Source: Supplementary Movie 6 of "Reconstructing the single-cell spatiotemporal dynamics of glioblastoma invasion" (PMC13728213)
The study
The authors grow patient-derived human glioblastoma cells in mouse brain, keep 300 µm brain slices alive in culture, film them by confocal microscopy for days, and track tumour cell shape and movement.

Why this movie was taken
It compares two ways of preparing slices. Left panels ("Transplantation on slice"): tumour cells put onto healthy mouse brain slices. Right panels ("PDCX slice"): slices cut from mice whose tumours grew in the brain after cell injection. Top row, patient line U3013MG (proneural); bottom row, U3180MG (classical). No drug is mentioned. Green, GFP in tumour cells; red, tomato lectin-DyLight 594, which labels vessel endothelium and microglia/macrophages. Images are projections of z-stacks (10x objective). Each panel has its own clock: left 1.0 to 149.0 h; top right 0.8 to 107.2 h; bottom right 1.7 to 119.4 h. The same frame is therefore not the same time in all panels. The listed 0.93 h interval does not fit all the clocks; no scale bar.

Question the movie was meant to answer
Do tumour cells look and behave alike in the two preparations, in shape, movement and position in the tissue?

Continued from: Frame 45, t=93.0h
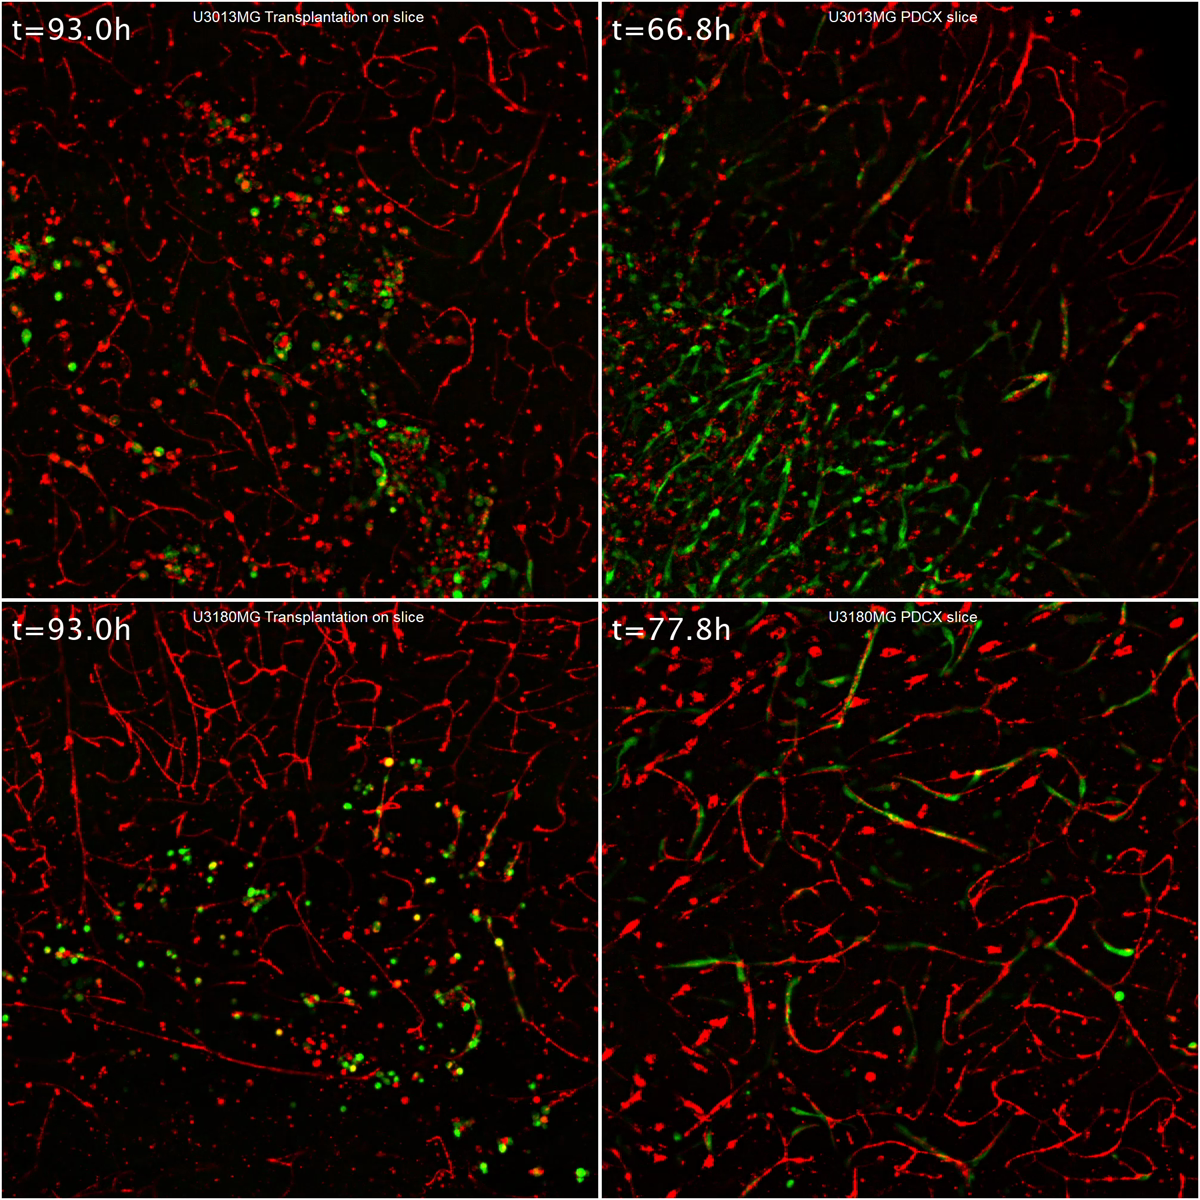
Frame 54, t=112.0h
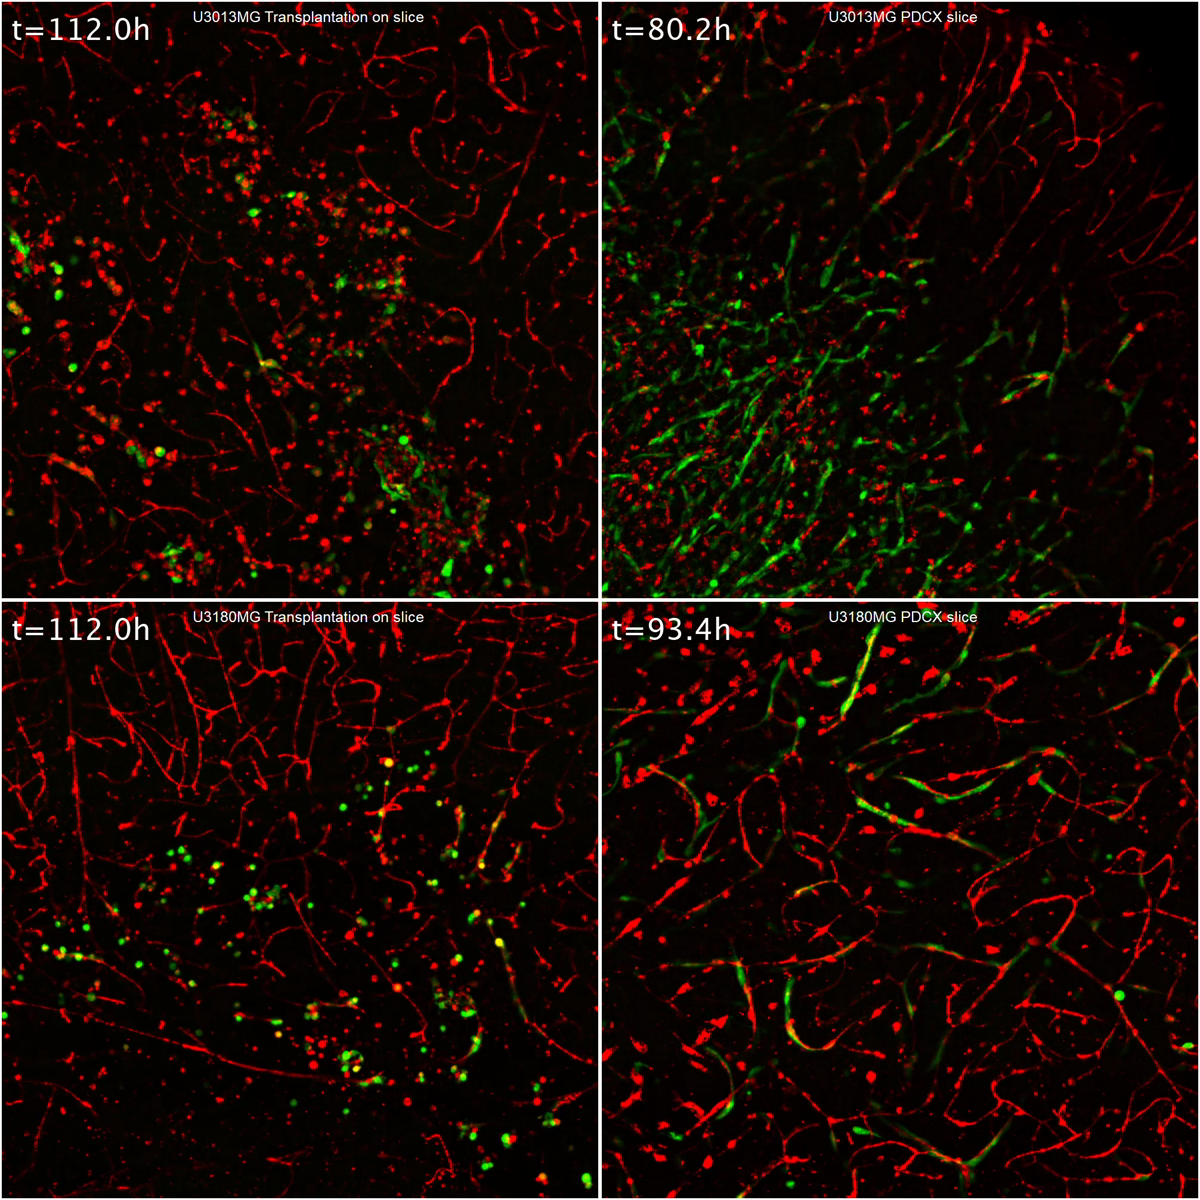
Xenograft cells are still reshaping and exploring, while polarization in the transplants spreads slowly and seems reversible. In the U3180MG PDCX slice, a compact cell near a bright perivascular spindle throws out long, crossing processes by about 81–83 h, next to a second, bulb-shaped cell. At 86–88 h two rounded bodies sit on what looks like one forked stalk, then separate by 90 h. Two cells crossing or a division could give this, and the frames do not decide. One body then reaches out a long, wavy process that points the way it moves by 93 h, so protrusion precedes the body. Elsewhere a faint cell lengthens into a curved strand with a bulbous end. The crescent cell slides to the end of its thin vessel branch and fades by 93 h, while its round neighbour remains fixed.

Beyond the dense U3013MG PDCX margin, GFP becomes more prominent at a vessel junction and along vessels toward the slice edge. A few scouts probably use vessels, while the dense zone itself expands only slightly.

In the U3013MG transplant, a GFP-positive cell beside another cluster settles on a vessel branch point by about 98–102 h, with arms along its limbs, so a transplanted cell can take a perivascular position. The stretched cell seen earlier is no longer distinct, perhaps having rounded up or rejoined its aggregate. U3180MG transplants stay mostly round and in place; GFP on several vessels persists without clear travel.

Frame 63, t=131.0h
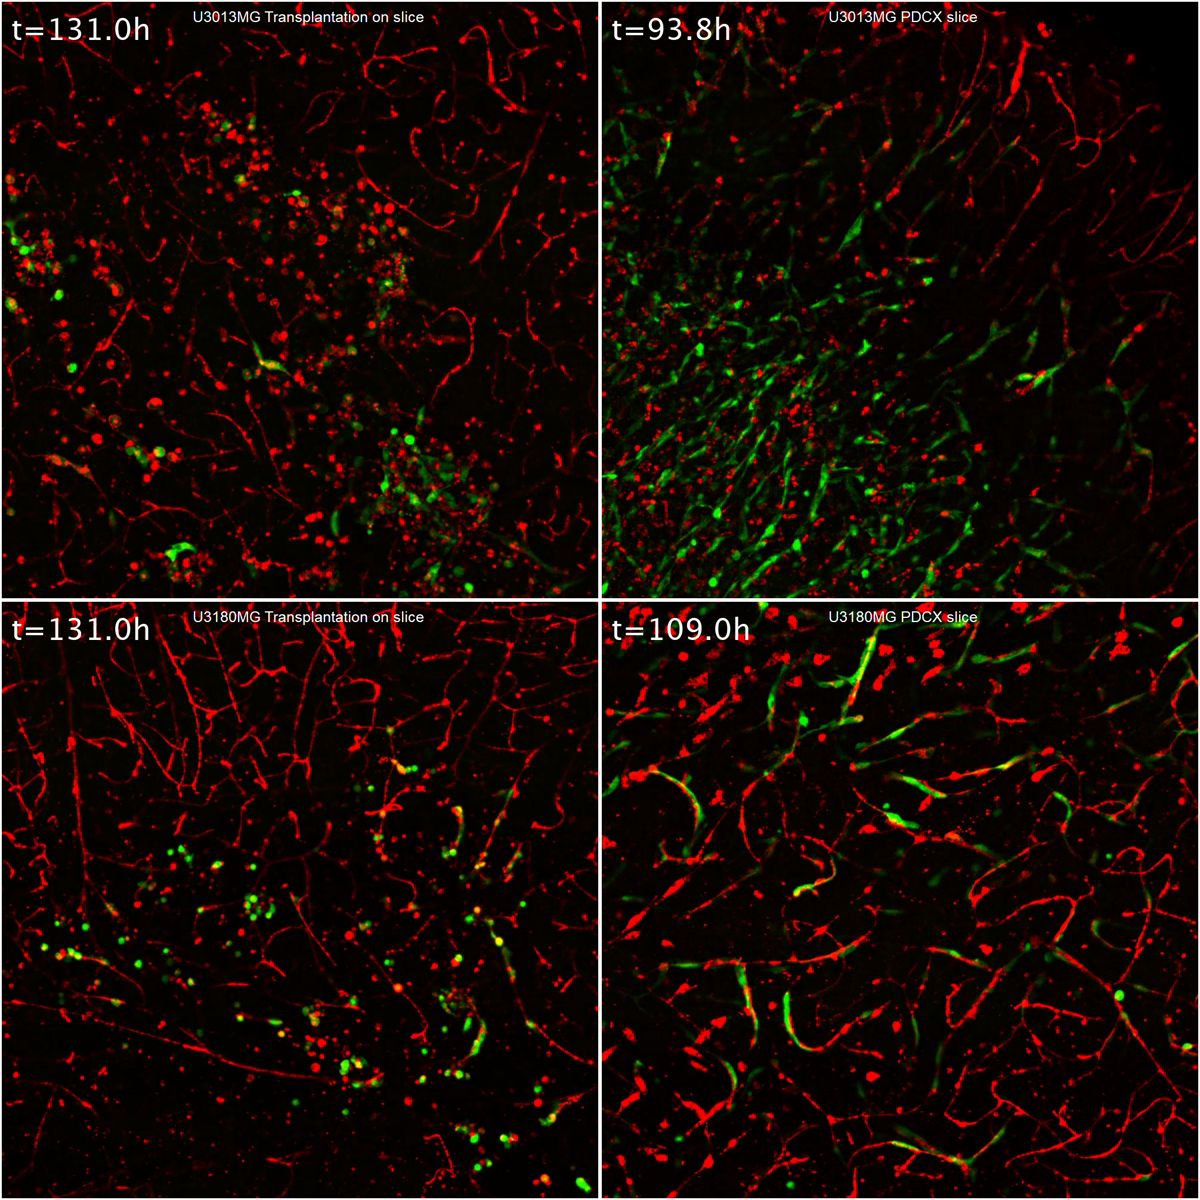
Xenograft cells are showing how body and process take turns, while U3013MG transplants begin to spread within their aggregates. In the U3180MG PDCX slice, the cell with the wavy process straightens and lengthens it ahead of a bulbous body, reaching close to a vessel junction by about 102–104 h. The process then shortens, and by 107–109 h the body lies at the junction, at the foot of the bright spindle's vessel, with a new process directed to the next limb. Migrating neurons likewise extend a leading process and then pull the body after it (PMC7490296). Two long perivascular cells shorten into thicker bodies between about 98 and 109 h, as GFP appears farther along one of their vessels; rear retraction fits, although overlapping cells could have separated. The bright spindle stays on its vessel but puts out side processes by 106–109 h, probably testing another path. The round cell remains fixed.

U3013MG PDCX spindles look shorter and more separate, with more compact bodies among them; no division is evident. One spindle appears farther outside the dense zone.

In the U3013MG transplant, GFP-positive cells form a branched network through the largest aggregate, an elongated cell lies beside it, and the cell on the vessel branch point keeps its arms. Most U3180MG transplants remain round and stationary, yet their GFP now overlaps vessels about three times as often as chance, so more of them are lying or stretching along walls.

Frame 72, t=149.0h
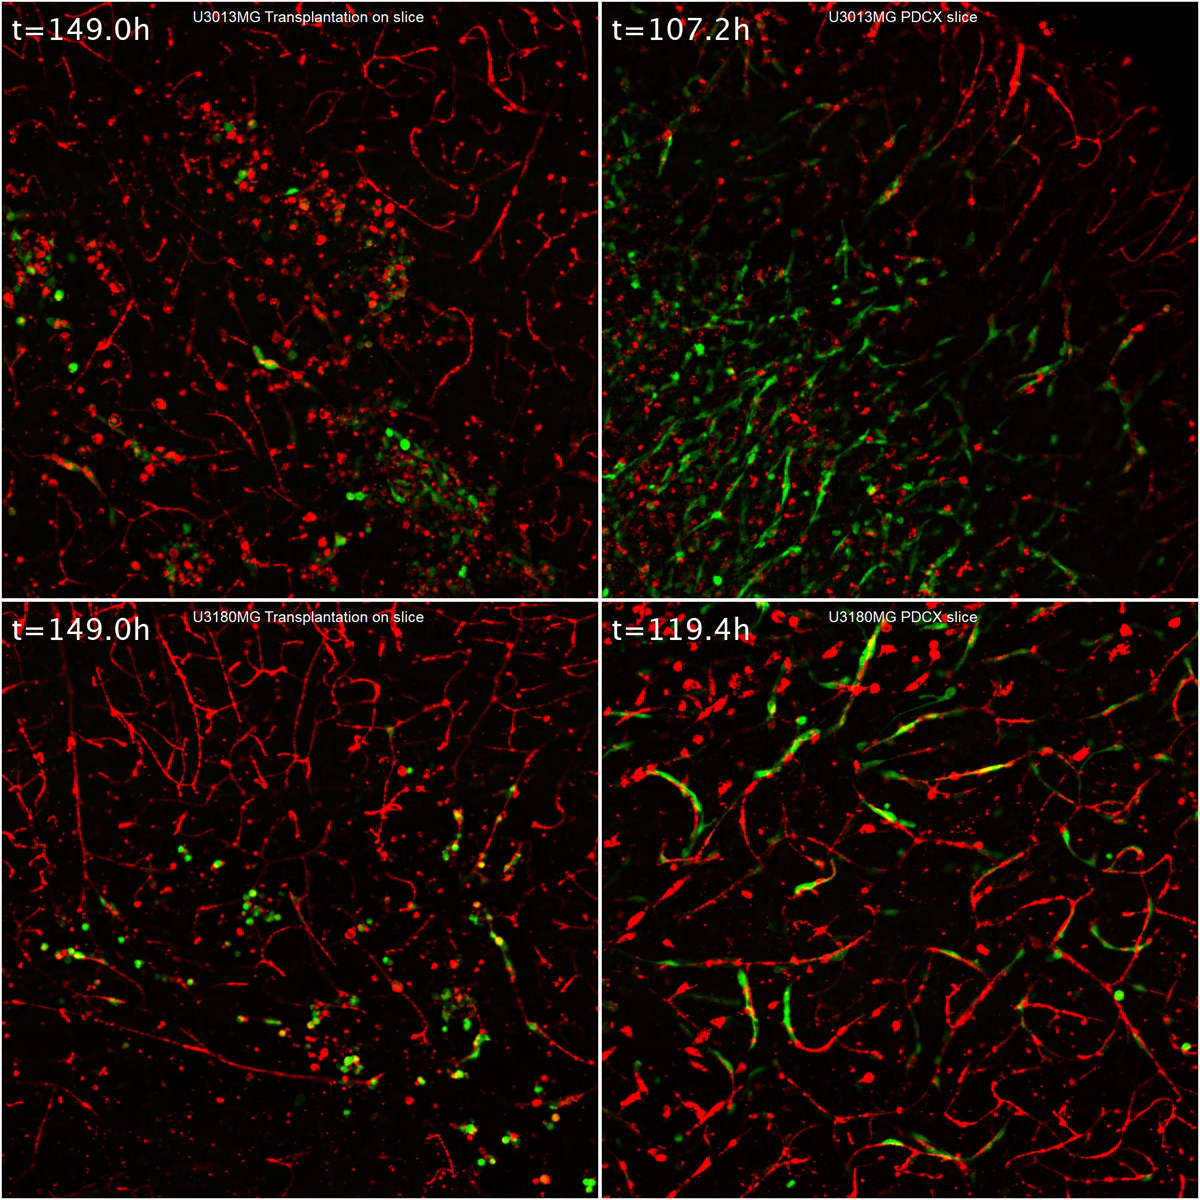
Resident U3180MG xenograft cells are still using vessels to move until their recording ends at 119.4 h, while transplanted cells gain little further polarity. The bulb-shaped cell that reached the foot of the bright spindle's vessel crosses the junction behind its process, and by 119.4 h a thick, elongated body lies along the adjoining limb. The spindle itself stays behind, so the newcomer probably made the turn, perhaps overlapping a resident there. Nearby, another cell first appears as a thin, forked process at about 112–116 h and then as a bulb behind it, again with the process leading. Another shifts along a vessel with a fine strand behind it.

U3013MG PDCX spindles stay aligned. Beyond the dense margin, a bright spindle collapses within about 3 h, near 95–97 h, into a granular round body, and a branched cell stands close to that site by 107 h. Injury, rounding and re-extension, or replacement by another cell could explain this. GFP on the vessel next to it lengthens, and the bright junction cells thin out.

In the U3013MG transplant, the aggregate's network persists. The elongated cell beside it shortens into a compact body close by, while a round cell at the rim stretches out and becomes two touching lobes by 149 h, through division or overlap. U3180MG transplants remain mostly round, and fewer separate bodies are detectable than at 93 h. Delayed, partial polarization on slices thus never matches the resident cells' sustained invasive behaviour here.

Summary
Glioblastoma cells invade by polarizing, gripping vessels or neuropil, and pulling their bodies forward. Resident xenograft (PDCX) cells include many elongated ones at the first frames (0.8 and 1.7 h). U3180MG cells then slide along vessels and bend with them. One probably shuttles up, down and up the same vessel limb by 47 h, others leave the vessel or turn at junctions, and some extend a long process first and bring the body after it until 119.4 h. This fits stop-and-go migration with reversible vessel guidance. U3013MG cells form roughly parallel streams by 26 h, mostly without a labelled vessel alongside, and later separate into aligned spindles. Their dense zone expands only slightly after about 60 h, but GFP in the sparse tissue beyond rises steadily, partly along vessels.

Transplanted cells start round. U3013MG cells gather with lectin-positive bodies into clumps by 37 h and compact aggregates by about 68–75 h. A few polarize briefly at 22–32 h and more from about 68–85 h; one settles across a vessel branch point, and a GFP-positive network persists in the largest aggregate to 149 h. U3180MG transplants become more detectable, stay mostly round and in place, and gradually come to lie on vessels.

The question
No: in these fields the cells differ in shape and mostly in movement, while position differs by line. About half of U3180MG PDCX objects are clearly elongated late on, against about a tenth of transplants; for U3013MG it is roughly a third against a tenth to a quarter. Time alone does not explain U3180MG, whose transplants at 112–149 h are still rounder than PDCX cells at 1.7 h. U3013MG transplants do approach the elongated share of PDCX cells at 0.8 h, so delay is part of the answer there. U3180MG transplants are the most static. U3013MG transplants rearrange, but mainly within clusters. For position, U3180MG PDCX GFP lies on vessels about three times as often as chance; transplants start at chance and approach three times by 131 h, so this difference narrows. The 37 and 75 h frames show the contrast best. The movie answers clearly for shape and partly for movement and position: cells are not tracked, projection can fake vessel contact, and there is one field per condition. U251 cells in mouse brain slices preferentially migrate along vessels (PMC6818150), so slices can support perivascular movement in another line.

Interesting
Round lectin-positive bodies more than triple around the U3013MG transplant by 18 h and barely rise elsewhere in the slice; they fill the aggregates, some with GFP. They also become more numerous in the U3013MG PDCX dense zone, where lectin labelling itself strengthens. They could be phagocytes engulfing tumour cells, or damaged tumour cells binding lectin. In the authors' clodronate movie, compact lectin-positive bodies increase in all untreated fields but not at the higher dose in two of three regions, which suggests that part of them are myeloid. The accumulation is clear, its identity here is not. Staining for Iba1, human nuclear antigen and a death marker, or depleting microglia, would separate these.

U3013MG PDCX cells seem to use two modes: aligned streams without labelled vessels in the dense zone, and vessel routes beyond it. The streams might follow axon tracts or one another. I am moderately confident, since weakly labelled vessels could be missed. Staining for myelin, neurofilament and CD31 would test this.

One U3180MG PDCX cell crawls to a vessel branch point in the first 14 h, rounds up by about 31 h and then stays fixed to 119.4 h, while neighbours pass it. It was motile first, so it probably arrested during the recording; quiescence, senescence and dying remain possible. A cell-cycle reporter and a live death dye would help.

